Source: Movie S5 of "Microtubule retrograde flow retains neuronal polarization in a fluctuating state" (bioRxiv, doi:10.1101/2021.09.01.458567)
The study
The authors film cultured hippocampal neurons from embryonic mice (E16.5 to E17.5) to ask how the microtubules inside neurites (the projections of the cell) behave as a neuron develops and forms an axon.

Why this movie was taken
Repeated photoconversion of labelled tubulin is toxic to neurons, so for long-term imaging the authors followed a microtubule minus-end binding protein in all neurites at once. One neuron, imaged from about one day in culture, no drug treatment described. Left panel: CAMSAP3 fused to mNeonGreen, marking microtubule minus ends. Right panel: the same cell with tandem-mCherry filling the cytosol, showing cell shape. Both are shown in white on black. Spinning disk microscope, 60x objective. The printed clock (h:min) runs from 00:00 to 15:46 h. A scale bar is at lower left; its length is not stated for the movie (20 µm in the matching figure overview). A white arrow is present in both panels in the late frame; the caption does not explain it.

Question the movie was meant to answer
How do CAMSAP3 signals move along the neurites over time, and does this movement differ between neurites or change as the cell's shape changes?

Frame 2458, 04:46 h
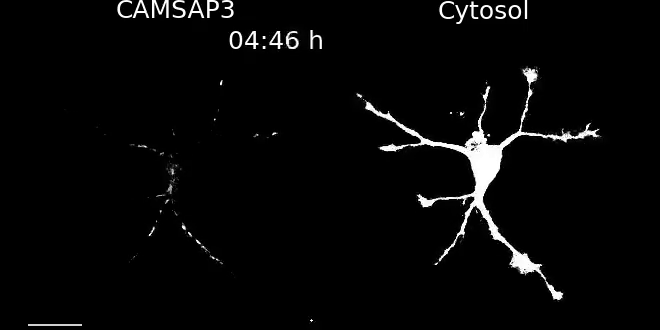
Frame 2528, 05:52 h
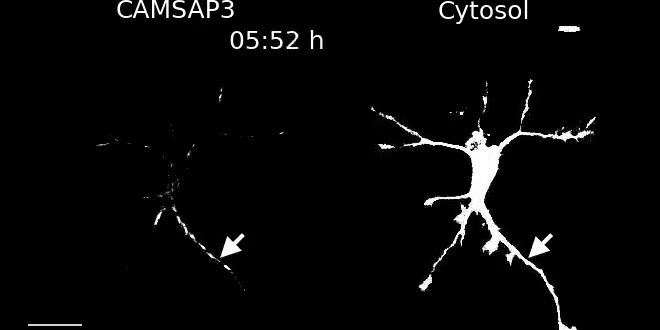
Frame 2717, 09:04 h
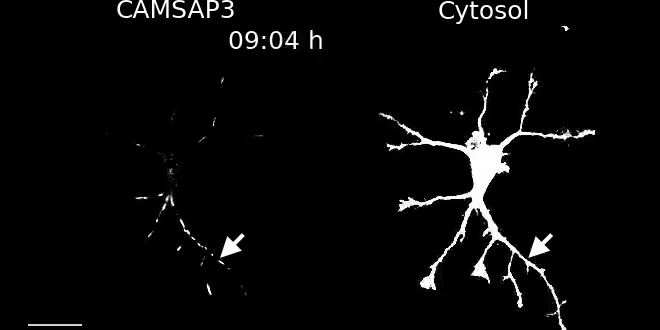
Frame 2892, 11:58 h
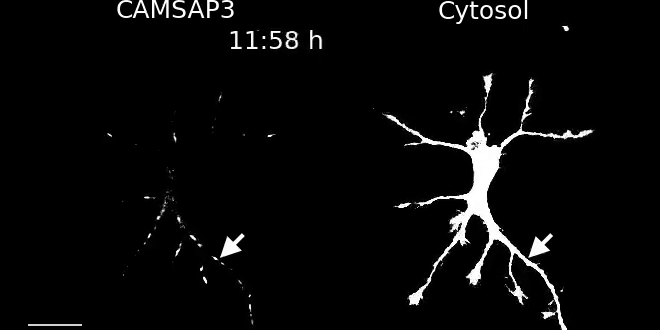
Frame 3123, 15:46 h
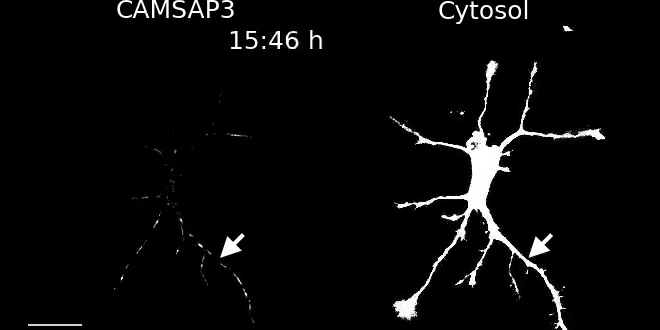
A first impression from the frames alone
The array splits at a branch point: inner microtubules leave while outer ones stay, and the gap later refills from outside. The frames show puncta near the arrow sliding to the branch point while the outer chain barely moves, leaving a marked-end-free stretch around 12:55-13:30. From about 13:10 the outer puncta drift inward in order at about 0.1 µm/min and reach or pass the arrow by 15:00-15:46. Inference: the shaft array is not one rigid block, and neighbouring segments can be held or released separately. The branch point, or the short spike that persists at the arrow, may be a mechanical boundary. The gap lacks marked minus ends but need not lack microtubules.

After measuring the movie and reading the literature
Neighbouring axon microtubule markers drift apart, then regroup
In one axon of one cell, two neighbouring groups of microtubule-end markers moved out of step, widening an unmarked stretch from about 9 to 15 micrometres before it filled again; the stretch opened beyond the nearby branch point, and whether that point plays any part is untested.

Untested, first: this is one clear event in one axon of one cell. No second CAMSAP3 movie was found, tubulin in the gap was not imaged, and the cause was not tested.

Before a neuron has an axon, the source paper finds that the microtubule array of a neurite slides towards the cell body together; in the axon this slows. Late in Movie S5, does the axonal array come apart at a branch point?

The separation is real. I merged the three playbacks and built a kymograph along the shaft. A bright CAMSAP3 patch was almost still near the arrow from 10:30 to 12:30, then moved inward at about 0.13 µm/min from 13:00. The innermost outer punctum came in by 3 µm between 12:00 and 12:45, went back out by 3 µm by 13:00, then drifted in at about 0.08 µm/min, reaching the arrow at 15:15. Between them marker signal fell to 1-4 grey levels, against 57-71 further out. The cytosol outline stayed within half a pixel.

Details change the first reading. The unmarked stretch already existed, 7.5-9 µm long, and widened to about 15 µm; it opened beyond the branch point. Refilling came mainly from outside, but faint puncta appeared near the arrow first. Evidence on the branch point is mixed: the gap's inner edge rested there from 13:20 to 13:40, perhaps because branch puncta enter there, while local flow at that position stayed at 0.12-0.16 µm/min. A boundary is not shown, nor fully excluded.

The best reading is uneven retrograde flow in a deformable array. Against it, segments at 10-19 and 28-38 µm share speed changes (r = 0.54, n = 27), and strong extension is rare at 26-34 µm in the window measure, partly because the gap cannot be tracked. Branch 2 carried puncta at up to 0.5 µm/min while the nearby shaft crept at 0.06, but branch and shaft speeds did not correlate (r = -0.20, n = 26). In Movie S2 two tubulin patches near a fork moved equally, over minutes.

The paper plots this axon in Fig. 2H, where gap and hook can be seen, without discussing them. Fig. 1E already shows unequal travel within neurites, and the published version says distal patches are on average 12.5% faster. What is left as new is this single out-of-step episode. Deciding experiment: two photoconverted tubulin patches about 10 µm apart, on unbranched shaft and across branch points, with CAMSAP3, in many young axons.

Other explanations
1. Branch point as mechanical boundary. The needed test (many branch points, with unbranched shaft as control) cannot be run here. For: the unanchored inner edge of the gap rests at 18.9-19.8 µm, the branch 2 position, from 13:20 to 13:40, and the track moved only 0.7 µm between 13:15 and 13:30. Against: puncta entering from branch 2 could produce that edge; local flow at 18 µm stayed 0.12-0.16 µm/min from 13:00 to 14:00; the gap opened at 25-34 µm, beyond the branch; extension above 0.1 is less frequent at 18-22 µm (22 and 9%) than at 10-14 (53 and 28%), where mixed streams confound it. A pause under about 15 min is not excluded. About 15%.
2. Pull from branch 2. For: branch flow of 0.46 µm/min near 12:30 and 0.36-0.52 at 13:30-13:45. Against: the nearby shaft moved at only 0.06 at 12:30; no correlation with shaft speed at 20-28 µm (r = -0.20, n = 26); branch flow was only 0.04 at the 10:15 event. About 10%.
3. Local pull on the outer segment (its 3-µm outward step coincides with side protrusions at 33-36 and 50-56 µm near 12:40). One coincidence, not tested. About 7%, or a contributor.
4. Puncta dissolving and re-forming. For: faint puncta in the gap fade, and new ones appear at the arrow; the printed kymograph trace fades near 13 h. Against: the bright patch and outer chain are continuous tracks. About 5%.
5. Drift, focus or tracing error: registration within 0.5 px and the gap seen in the published kymograph. About 3%.

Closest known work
Nearest: PMC9635824 (opened in passages), the published version. Same kymograph (its Fig. 3E, movie S8); distal patches on average only 12.5% faster than proximal; latrunculin disperses patches; after dynein recruitment flow later becomes less uniform. Left as new: one description of out-of-step, briefly opposed movement within a newly slowed axon, which is plotted there but, in the passages read, not described.
PMC9635826 (opened in passages): microtubule network mobility differs between neurites; the passages returned describe nothing within one axon at a branch.
PMC12718633 (opened in passages): stable microtubules flow retrogradely at a median 0.15 µm/min and slide in stage 2 neurons; similar speed, different marker and stage.
PMC5544698 (opened in passages): microtubule velocity varies with position along the axon; direction and cell type differ.

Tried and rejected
First registration script failed; its rerun compared mismatched panels (discarded); corrected in a check. The automatic branch 2 trace jumped at 12:30 and is not used; branch speeds come from a check. Branch-to-shaft coupling: tested, not supported. 'Inner segment restarts first, outer follows': withdrawn, because the 34-38 µm puncta moved inward earlier. The bright column at 26.5 µm in the cytosol width map is probably the arrow overlay and is not used as a spike. Total tubulin in the gap and repetition in a second CAMSAP3 cell cannot be tested with these files.

